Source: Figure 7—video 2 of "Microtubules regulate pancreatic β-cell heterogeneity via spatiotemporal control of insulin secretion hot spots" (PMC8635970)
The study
The authors use islets from Ins-Apl mice, attached to human vascular extracellular matrix, and alter microtubules with drugs to test what they do in the response of single β-cells to glucose.

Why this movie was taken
It is the nocodazole half of a pair; the other movie shows a DMSO-treated control islet. Nocodazole depolymerises microtubules; the islet was preincubated with it for 4 h (label "Noc"). The view is the edge of one living islet. Cyan is Calbryte 520, a calcium dye that brightens when calcium rises; cells take up different amounts of it. Red is histone 2B-mApple made from the Ins2 locus, which marks β-cell nuclei. Single-plane spinning disk confocal, 50 ms exposures recorded continuously, each 10 time frames averaged. The printed clock gives min:s after addition of 20 mM glucose and runs from 01:23 to 02:12. Scale bar 10 µm.

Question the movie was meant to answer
Without microtubules, does calcium in individual β-cells change after glucose is added, and if so when, in which cells and in what pattern?

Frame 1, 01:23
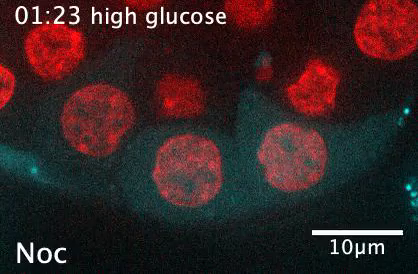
These are β-cells at the rim of a living mouse islet, each marked by H2B-mApple on the chromatin of a cell that has used its Ins2 locus. Normally a β-cell takes up and metabolises glucose, the rising ATP/ADP ratio closes its K-ATP channels, the membrane depolarises, and calcium enters through voltage-gated channels to trigger fusion of insulin granules. Gap junctions couple neighbouring β-cells electrically, so their calcium rises tend to come together. Microtubules carry and position the granules, and known work also links them to restraint of secretion. Here 4 h of nocodazole should have removed them, although nothing in this view shows microtubules directly. The test is whether glucose can still drive the calcium step without them.

At 83 s after glucose, the cells look quiet: Calbryte is faint and even through the cytoplasm of the two best-loaded rim cells, and also fills the chromatin-poor parts of their nuclei. The rim cell beside them is dimmer and the deeper β-cells are almost dark, which probably reflects poor dye entry rather than lower calcium. One frame cannot separate the two, so each cell must be compared with itself over time. The small bright points at the margin are probably trapped dye.

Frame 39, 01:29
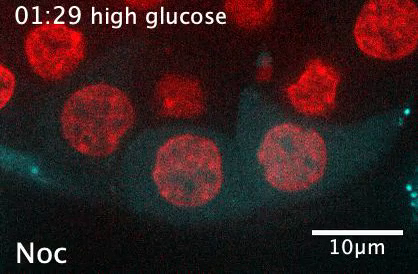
The β-cells have not yet made the calcium step: from 83 to 89 s after glucose, no cell brightens and no wave crosses the rim. Calbryte in the two best-loaded cells instead sinks slightly and gradually, in cytoplasm and nucleus alike. Bleaching under continuous exposure could explain this. So could a real small fall in calcium: in other islet work, glucose first lowers cytosolic calcium as new ATP drives SERCA pumps to load the ER, before the membrane depolarises. The decline is too small here to choose between them.

The cells are probably still in the metabolic lag, with ATP/ADP rising but too many K-ATP channels open for the membrane to reach the threshold of the voltage-gated calcium channels. A lag of this length is normal in untreated islets, so the silence does not yet count as an effect of nocodazole. The nuclei keep their shape and place, so the cells are not moving or changing focus enough to hide a response.

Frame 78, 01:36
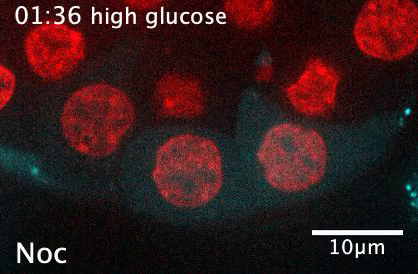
The β-cells still hold calcium at rest: from 89 to 96 s after glucose, neither of the two best-loaded rim cells shows a step, a lasting flash or a local hot spot, and their dimmer neighbour stays quiet too. Calbryte is steady in cytoplasm and nucleus, with at most a slight further fade, so bleaching and ER calcium uptake both remain possible. The nuclei are about one and a half times as bright as their cytoplasm even at rest, probably because nucleoplasm has no organelles to exclude dye, so later comparisons must use the change in each compartment.

This steady baseline suggests that 4 h in nocodazole has not by itself left these cells with high or spontaneously spiking calcium, at least in this window. Their membranes are probably still below the threshold of the voltage-gated channels. Gap junctions may help keep them there, because in other islet work coupled, quiet neighbours drain current from any cell that begins to depolarise early. The poorly loaded deeper cells cannot be judged. At just over a minute and a half, the delay is still compatible with a normal metabolic lag: in mouse slices the first cells respond at a median of 93 s [PMC3554663].

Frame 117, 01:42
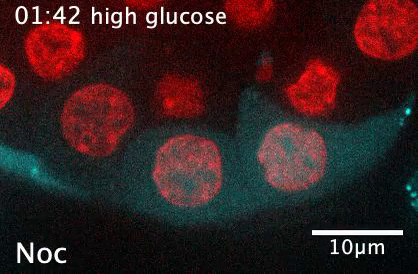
The β-cells have made the calcium step: between 101 and 102 s after glucose, Calbryte rises abruptly in both well-loaded rim cells, after staying flat from 96 s. A thin, well-loaded strip of cell farther along the rim, whose nucleus is out of view, brightens with them. The jump, roughly half to nine-tenths above rest depending on place, far exceeds the slow fade before it, and the nuclei have not shifted, so a focus change is unlikely.

The K-ATP channels have probably now closed enough for the membranes to reach threshold, opening voltage-gated calcium channels. The rise fills each whole cell, including the nucleoplasm, as expected when calcium spreads through nuclear pores. Several cells rising within half a second suggests electrical coupling through gap junctions, though their order is unresolved. The dim neighbour also rises, by about a third of its own resting level, which looks faint only because it holds little dye. The deeper cells show no clear change yet.

If nocodazole did remove the microtubules, glucose can still trigger calcium without them; whether the rise lasts remains open.

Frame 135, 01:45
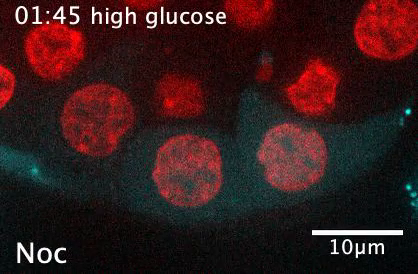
The β-cells are firing calcium in brief, shared pulses, so the step at 102 s was really the start of a burst. Calbryte peaks near 103 s after glucose, dips, peaks again about a second later, then sinks close to its starting level by 105 s. Both well-loaded rim cells and the thin strip follow this course together, which supports gap-junction coupling. The dim neighbour's cytoplasm follows the same two peaks at low absolute brightness, and the nucleus of one deeper β-cell, set apart from the rim cells by a dark gap, brightens by a trace just after each peak.

The nuclei lag: as the cytoplasm dips after each peak, Calbryte in the nucleoplasm stays high or climbs, then falls too. Calcium is therefore probably entering at the plasma membrane and diffusing inward, consistent with short openings of voltage-gated channels rather than release throughout the cell. Between pulses the membrane probably repolarises through potassium channels while SERCA, plasma-membrane pumps and sodium–calcium exchange clear calcium.

After nocodazole, these cells can thus both admit calcium and remove it within about a second. Secretion itself is not visible.

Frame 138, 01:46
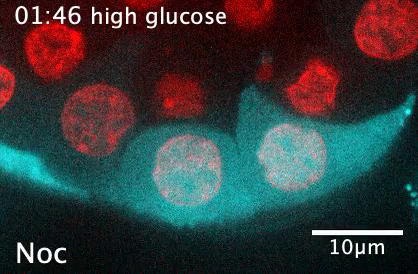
The β-cells fire again: after returning close to resting calcium at 105 s, both well-loaded rim cells and the thin strip light up together by 106 s, from near baseline to strong Calbryte with no intermediate stage caught. So the first burst was not an isolated discharge, and this one starts higher, lifting Calbryte to about three to five times its resting level. The membranes have probably been driven back over threshold because K-ATP channels remain largely closed, reopening the voltage-gated calcium channels. The quick recovery suggests that those channels were not held inactivated and that the pumps had restored the calcium gradient.

The nucleoplasm is bright already, but relative to rest it has gained less than the outward-facing cytoplasm, so calcium is probably still diffusing in through nuclear pores. The dim neighbour brightens too, nucleus included, probably a weakly reported response of its own, although stray light from its bright neighbours could contribute. Joint firing again favours gap-junction coupling, which seems to survive nocodazole.

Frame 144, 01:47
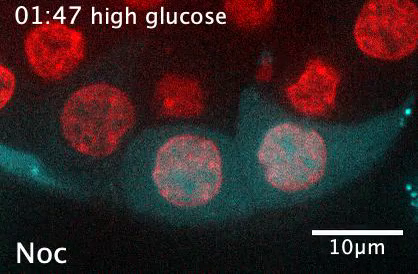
The β-cells end this second discharge by clearing calcium: within about half a second both well-loaded rim cells and the thin strip drop together from strong Calbryte to a low level by 107 s. The membranes have probably repolarised through potassium channels, shutting the voltage-gated channels, while SERCA, plasma-membrane pumps and sodium–calcium exchange draw calcium down. A shared end as well as a shared start strengthens the case for electrical coupling.

Just before the fall, the nucleoplasm of both cells kept brightening while the outward-facing cytoplasm had begun to dim. The rounder cell's cytoplasm farther from the margin still climbed a little, as expected if calcium enters near the surface and spreads inward, reaching the nucleus through its pores. As the cytoplasm falls, the nuclei keep more of their rise. Their greater brightness need not mean more calcium there, since organelles exclude dye from part of the cytoplasm and the nuclei are brighter even at rest. The dim neighbour's faint signal fades too, so its own response and stray light remain inseparable.

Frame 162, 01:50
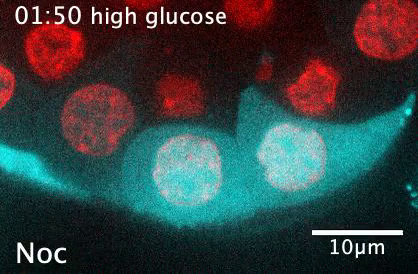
The β-cells fire a third joint discharge after a pause of about two seconds. Calcium kept draining from both well-loaded rim cells and the thin strip until 108 s, lay near its low level into 109 s, then rose in all three within the same half second or so to strong Calbryte by 110 s. Repeated pulses separated by recovery suggest a membrane oscillating around threshold, with voltage-gated calcium channels probably reopening as potassium currents wane while most K-ATP channels stay closed.

This onset shows the route of calcium more directly: the cytoplasm brightens first, while the nucleoplasm is still dim, and the nuclei fill afterward. In the rounder rim cell the outward-facing cytoplasm is brighter than the inner side during the rise, perhaps because more calcium enters there, though cell thickness could contribute. The dim neighbour again brightens only faintly. Coupled, repetitive firing thus persists after nocodazole.

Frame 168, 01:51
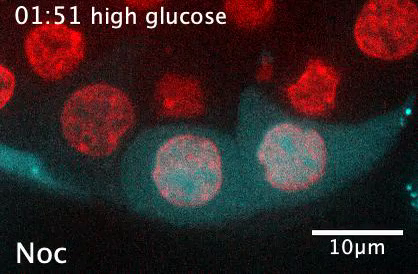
The β-cells are ending their third joint discharge, much as they ended the second. The thin strip has just begun to dim and the elongated rim cell's cytoplasm has levelled off while Calbryte in the nucleoplasm of both well-loaded cells is still climbing. Then all three drop together to a low level by 111 s. Entry through voltage-gated channels has probably stopped as potassium channels repolarise the membrane, leaving pumps and exchangers to clear the cytoplasm while calcium already inside is still equilibrating through nuclear pores. The nuclei keep a larger share of their rise than the cytoplasm and drain last.

In the rounder cell, the outward-facing excess of calcium is almost gone after the fall. This favours stronger local entry over cell thickness, which would not change.

Discharges have now begun near 102, 106 and 110 s, suggesting a cycle of about four seconds, perhaps paced by calcium-activated potassium current. Coupled firing and clearance thus remain repeatable after nocodazole.

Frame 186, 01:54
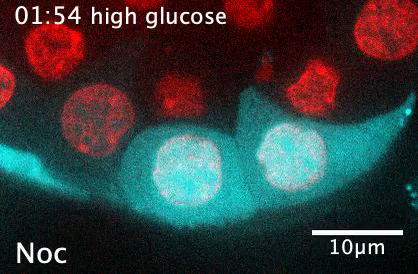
The β-cells fire a fourth joint discharge. After calcium finished draining from the nuclei, both well-loaded rim cells and the thin strip stayed near baseline through about 112 s, then all brightened within roughly half a second during 113 s. Onsets near 102, 106, 110 and 113 s keep an interval of just under four seconds. The silence between them probably reflects potassium current holding the membranes below threshold until it wanes and voltage-gated calcium channels reopen together.

In the rounder cell, the outward-facing excess of calcium reappears with the rise, after its cytoplasm was nearly even at rest. Its return strengthens the case for stronger entry or weaker buffering there. In mouse pancreatic slices, calcium waves start where β-cells meet the capillary [PMC9126582], but which surface holds the channels is not visible here. The nuclei fill late again: at 114 s they are still gaining fastest, while the cytoplasm of all three climbs only a little further.

The dim neighbour's nucleus also brightens faintly and late, as expected of a real but poorly reported response; stray light remains possible.

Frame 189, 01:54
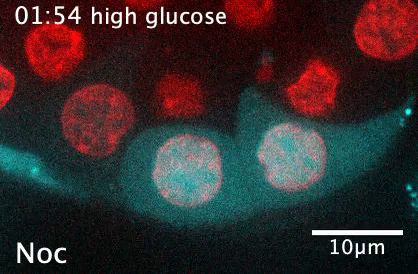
The β-cells shut off their fourth joint discharge: within about half a second, still in the 114th second, Calbryte drops sharply in both well-loaded rim cells and the thin strip. Voltage-gated calcium channels have probably closed together as potassium current repolarises the coupled membranes, leaving SERCA, plasma-membrane pumps and sodium–calcium exchange to clear what entered. The nuclei dim too but keep about 60% of their rise when the cytoplasm keeps about 40%, as expected if nuclear calcium must leave through the pores before it can be removed.

In the rounder cell, the outward-facing excess flattens again. At the peak its cytoplasm was also clearly brighter than its elongated neighbour's along their shared border, although it is slightly dimmer there at rest, and that contrast now nearly vanishes. The contrast therefore probably reflected a larger calcium rise there, rather than dye loading or thickness alone. Coupling seems to share the timing of discharges without equalising calcium between cells. The bursts still terminate cleanly after nocodazole.

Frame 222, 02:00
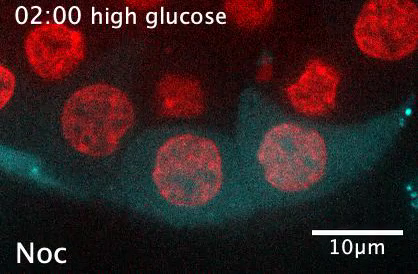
The β-cells complete a fifth joint discharge and appear to begin a sixth. Calbryte stays low in both well-loaded rim cells and the thin strip from 115 to 116 s, is strong in all three at 117 s, falls through 118 s and is low again by 119 s. By 120 s the cytoplasm of all three has brightened slightly while the nuclei remain low. That is the signature of an early rise, with calcium entering at the surface before it diffuses through nuclear pores.

The interval is now about three to three and a half seconds, slightly shorter than at first, so potassium current and voltage-gated calcium channels are probably still alternating in control of the coupled membranes, while glucose metabolism keeps most K-ATP channels closed. The outward-facing excess in the rounder cell returns at the peak and fades with the fall, again favouring local entry or weaker buffering. About 18 s of repeated firing argues that, after nocodazole, the glucose response is a sustained oscillation rather than a brief initial burst.

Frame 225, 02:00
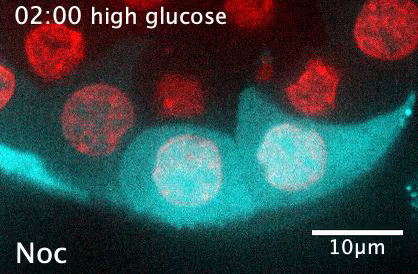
The β-cells carry the small rise at the start of the 120th second into a sixth joint discharge. Within that second, both well-loaded rim cells and the thin strip go from low to strong Calbryte in one step, too fast to tell which leads. Voltage-gated calcium channels have probably opened regeneratively across coupled membranes once threshold was passed. The rhythm has held at three to four seconds. The nuclei, still low just before, are already bright, so most of their filling fits inside this step. The outward-facing excess returns in the rounder cell.

The dim neighbour now gives better evidence of its own response: Calbryte rises faintly in its nucleus and cytoplasm and fades out toward the deeper β-cells, while the deeper cell directly against the rounder bright cell shows no such nuclear rise. Stray light should have reached that cell too, so the neighbour is probably a poorly loaded member of the same coupled group. One deeper β-cell, separated from the elongated cell by a dark gap, also brightens faintly within its nuclear outline, as it has with earlier discharges. Firing after nocodazole thus reaches beyond the rim, though other deeper cells stay dark.

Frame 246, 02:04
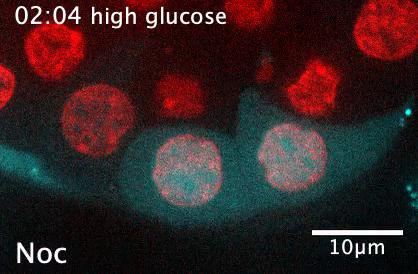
The β-cells hold their sixth discharge longer than the four before it, and calcium climbs higher than before. Calbryte stays strong in both well-loaded rim cells and the thin strip from late in the 120th second until 123 s, then falls and is low by 124 s. Discharges two to five collapsed after about a second. The membranes probably fired several spikes in quick succession, as in the first burst: Calbryte dips and recovers around 122 s in the strip, the elongated cell and the dim neighbour together. Potassium current may have built up more slowly this time.

With entry prolonged, the nuclei fill further. They keep more of their signal as the cytoplasm fades, then drain last. The outward-facing excess in the rounder cell lasts until the fall and then flattens, as expected if it depends on continuing entry. The dim neighbour's nucleus fades with the group.

No new rise has begun by 124 s, so the interval of three to four seconds is not fixed: after nocodazole the cells still fire together, but discharge length varies.

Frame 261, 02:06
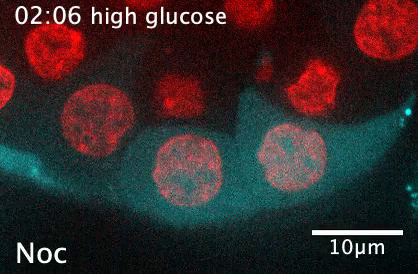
The β-cells begin a seventh joint discharge after finishing recovery from the long sixth. Calcium drains from the nuclei during the 124th second, Calbryte stays low through 125 s and into the 126th, then both well-loaded rim cells and the thin strip brighten together. Onsets are now about six seconds apart, but the pause is still only about two seconds, so the sixth discharge itself accounts for most of the delay. Potassium current probably waned on much the usual schedule, letting voltage-gated calcium channels reopen.

The rise is caught early: the outward cytoplasm is modestly raised, to about two and a half times its resting level, while the nuclei have gained much less. The excess lies along the outward margin of the rounder cell and reaches into the elongated cell's outer part, again favouring stronger entry or weaker buffering there. The dim neighbour's cytoplasm brightens too, and its nucleus gains a little, which suits a genuine response. Coupled firing thus resumes after nocodazole.

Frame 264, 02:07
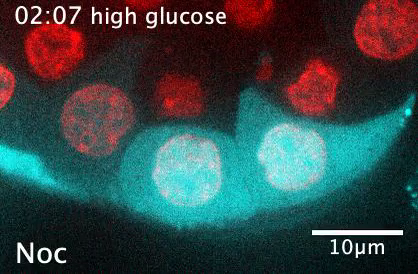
The β-cells drive the seventh joint discharge close to its full strength: by 127 s Calbryte is strong in both well-loaded rim cells and the thin strip, which rise together in one step too fast to show a leader. Voltage-gated calcium channels have probably now opened regeneratively across the coupled membranes, after the modest rise half a second earlier.

Both nuclei have filled most of the way within the same step, though in proportion to rest they still trail the outward cytoplasm. The rounder cell again carries more calcium on its outward side and toward its border with the elongated cell, a gradient that entry near that surface would produce.

In the dim neighbour the nucleus now makes most of its gain, while the deeper cell against the rounder cell shows no nuclear rise, again favouring a weakly reported response over stray light. The long sixth discharge therefore did not exhaust the calcium response after nocodazole.

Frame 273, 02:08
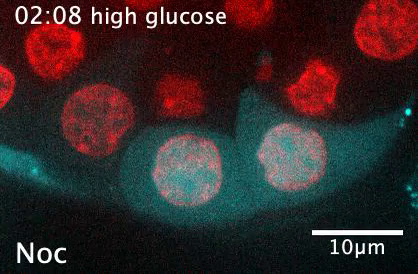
The β-cells end their seventh joint discharge after roughly a second, so they return to the short form that preceded the long sixth. Before the fall, Calbryte climbs a little further in the nuclei of both well-loaded rim cells and in the rounder cell's cytoplasm, while the thin strip has already levelled off. The thin strip is shallow and close to a surface, so calcium may equilibrate sooner there than in the thicker rounder cell. All three then fall together and are low by late in the 128th second, with no clear leader. Potassium current has probably repolarised the coupled membranes.

The nuclei stay bright as the cytoplasm fades, then decline while keeping more of their rise. The outward-facing excess flattens again, as it should once local entry stops. The dim neighbour's nucleus loses its faint gain along with the group. After nocodazole, clearance still works promptly even after a prolonged discharge.

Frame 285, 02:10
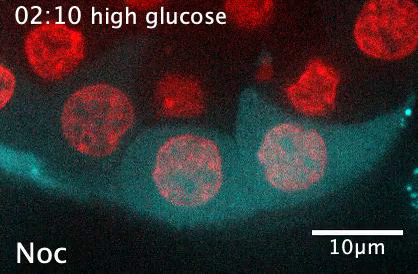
The β-cells finish emptying calcium after the seventh discharge and begin an eighth. Calbryte in the nuclei drops during the 129th second, and the group rests at a low level into the 130th, though less fully drained than in the early pauses. Both well-loaded rim cells and the thin strip then begin to brighten together, again too fast to show a leader. Onsets are back to about four seconds apart, so the long sixth discharge delayed the rhythm once without slowing its later pace. Potassium current has probably waned again, letting voltage-gated calcium channels reopen across the coupled membranes.

This early, modest rise shows calcium's path: the cytoplasm has roughly doubled while the nuclei have gained much less. In the rounder cell, the rise is largest along the outward margin and smaller on the inner side, favouring strong outward entry. However, the bright band nearly joins the thin strip, so an overlapping thin cell could contribute. The dim neighbour's cytoplasm also makes more of its rise than its nucleus, supporting its own response. Coupled oscillation thus persists after nocodazole.

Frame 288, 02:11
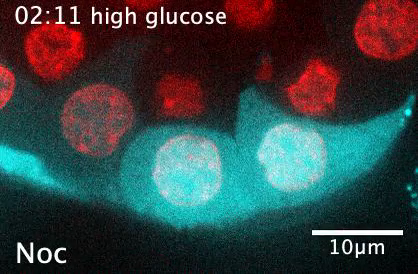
The β-cells now drive the eighth joint discharge to strong calcium: both well-loaded rim cells and the thin strip jump together in one step between 130 and 131 s, continuing the modest early rise just before it. Voltage-gated calcium channels have probably now opened regeneratively across the coupled membranes, about four seconds after the seventh onset.

Both nuclei make most of their gain within this step, close behind the cytoplasm. The rounder cell again carries more calcium on its outward side and toward its elongated neighbour, consistent with entry there.

The dim neighbour's nucleus gains faint Calbryte while the deeper cell against the rounder one shows no nuclear rise, again favouring a weakly reported response. Nearly 30 s after the first burst, the discharges remain strong, well above that first burst, so glucose sustains coupled calcium firing after nocodazole.

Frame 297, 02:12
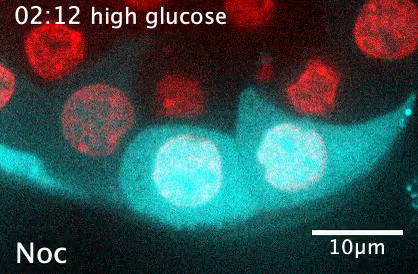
The β-cells carry the eighth discharge to its peak, and it has not ended when the recording stops. Through the 131st second Calbryte climbs further in the rounder rim cell's cytoplasm and in both nuclei, as calcium continues to spread inward. By 132 s the elongated cell and thin strip dim slightly while the rounder cell stays bright, so their shared border stands out again. The rounder cell also kept gaining after the strip levelled off in earlier discharges. Each cell may keep its own balance of entry and clearance, or calcium may simply take longer to fill the thicker cell. The dim neighbour's nucleus again gains faint signal, and so does the deeper nucleus beyond the dark gap.

After 4 h in nocodazole, then, glucose evokes a rise about 102 s after addition, followed by coupled pulses mostly three to four seconds apart that grow stronger than the first burst. If microtubules are gone, this group does not need them for calcium signalling. Whether nocodazole alters the timing or strength needs comparison with DMSO islets, and most of the poorly loaded deeper cells remain unjudged.

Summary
Β-cells turn glucose metabolism into electrical activity: rising ATP/ADP closes K-ATP channels, the membrane depolarises, and calcium enters through voltage-gated channels to trigger insulin granule fusion. Neither the channels nor secretion is visible here; Calbryte reports only the calcium. From 83 to about 101 s after glucose, the cells stay quiet, with at most a slight fade. By 102 s, two well-loaded rim cells and a thin strip of cell rise together, beginning a burst with peaks near 103 and 104 s. Further joint discharges begin near 106, 110, 113, 117, 120, 126 and 130 s and grow: peak Calbryte in the rounder cell goes from about three times rest in the first burst to over six times. Most last a second or two, then calcium is cleared almost to its starting level, slightly less completely toward the end; the sixth stays high until 123 s. The eighth is still high when recording ends at 132 s. Potassium currents probably end each discharge while pumps and exchangers remove calcium. Joint timing suggests gap-junction coupling. The nuclei fill after the cytoplasm and drain last.

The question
Yes: after 4 h in nocodazole, calcium rises in individual β-cells about 102 s after glucose, then repeats as synchronous pulses, mostly three to four seconds apart. Both well-loaded rim cells and the thin strip clearly take part, their dim neighbour very probably does, and the nucleus of at least one deeper β-cell flickers faintly in step. Other deeper cells stay dark and cannot be judged. The movie answers when, where and in what pattern clearly for this group, but only partly for the islet. Compare the quiet cells at 01:23 with the discharges at 01:46 and 02:12. Loss of microtubules is not shown. The paired DMSO islet behaves much alike: quiet until a brief joint pulse near 112 s, then joint pulses mostly two and a half to four seconds apart that also grow, with one prolonged discharge. The pair thus shows no gross effect of nocodazole, but one islet each cannot establish differences in delay, strength or rhythm. In mouse slices the first cells normally respond at a median of 93 s [PMC3554663].

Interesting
1. Nuclear calcium lags. At 02:06 the outward cytoplasm is modestly raised while the nuclei have gained much less; in the fall at 01:54 the nuclei keep about 60% of their rise and the cytoplasm about 40%. The nuclei are brighter even at rest, so only these changes count. The nucleus may smooth fast pulses, perhaps affecting calcium-dependent transcription. I am fairly sure of the lag, less of its meaning. Nuclear- and cytoplasm-targeted calcium sensors imaged faster would test it.

2. The rounder cell, and to some extent the elongated one, repeatedly gains more calcium on its outward side (01:46), and the difference flattens between discharges. This could reflect clustered channels or weaker buffering; in mouse slices, calcium waves start at the capillary face of β-cells [PMC9126582]. An overlapping thin cell could contribute. Confidence is moderate. Fast volume imaging, with calcium-channel and basement-membrane staining, would help.

3. Coupled cells share timing but not calcium time course: within most discharges the rounder cell keeps climbing after the thin strip has levelled off, and it rises more than the elongated cell along their shared border. Each cell may set its own entry and clearance, or calcium may simply take longer to fill a thicker cell. The cells do not end discharges in a reliable order. Confidence is moderate. A ratiometric sensor with paired voltage imaging, with and without gap-junction block, would test this.

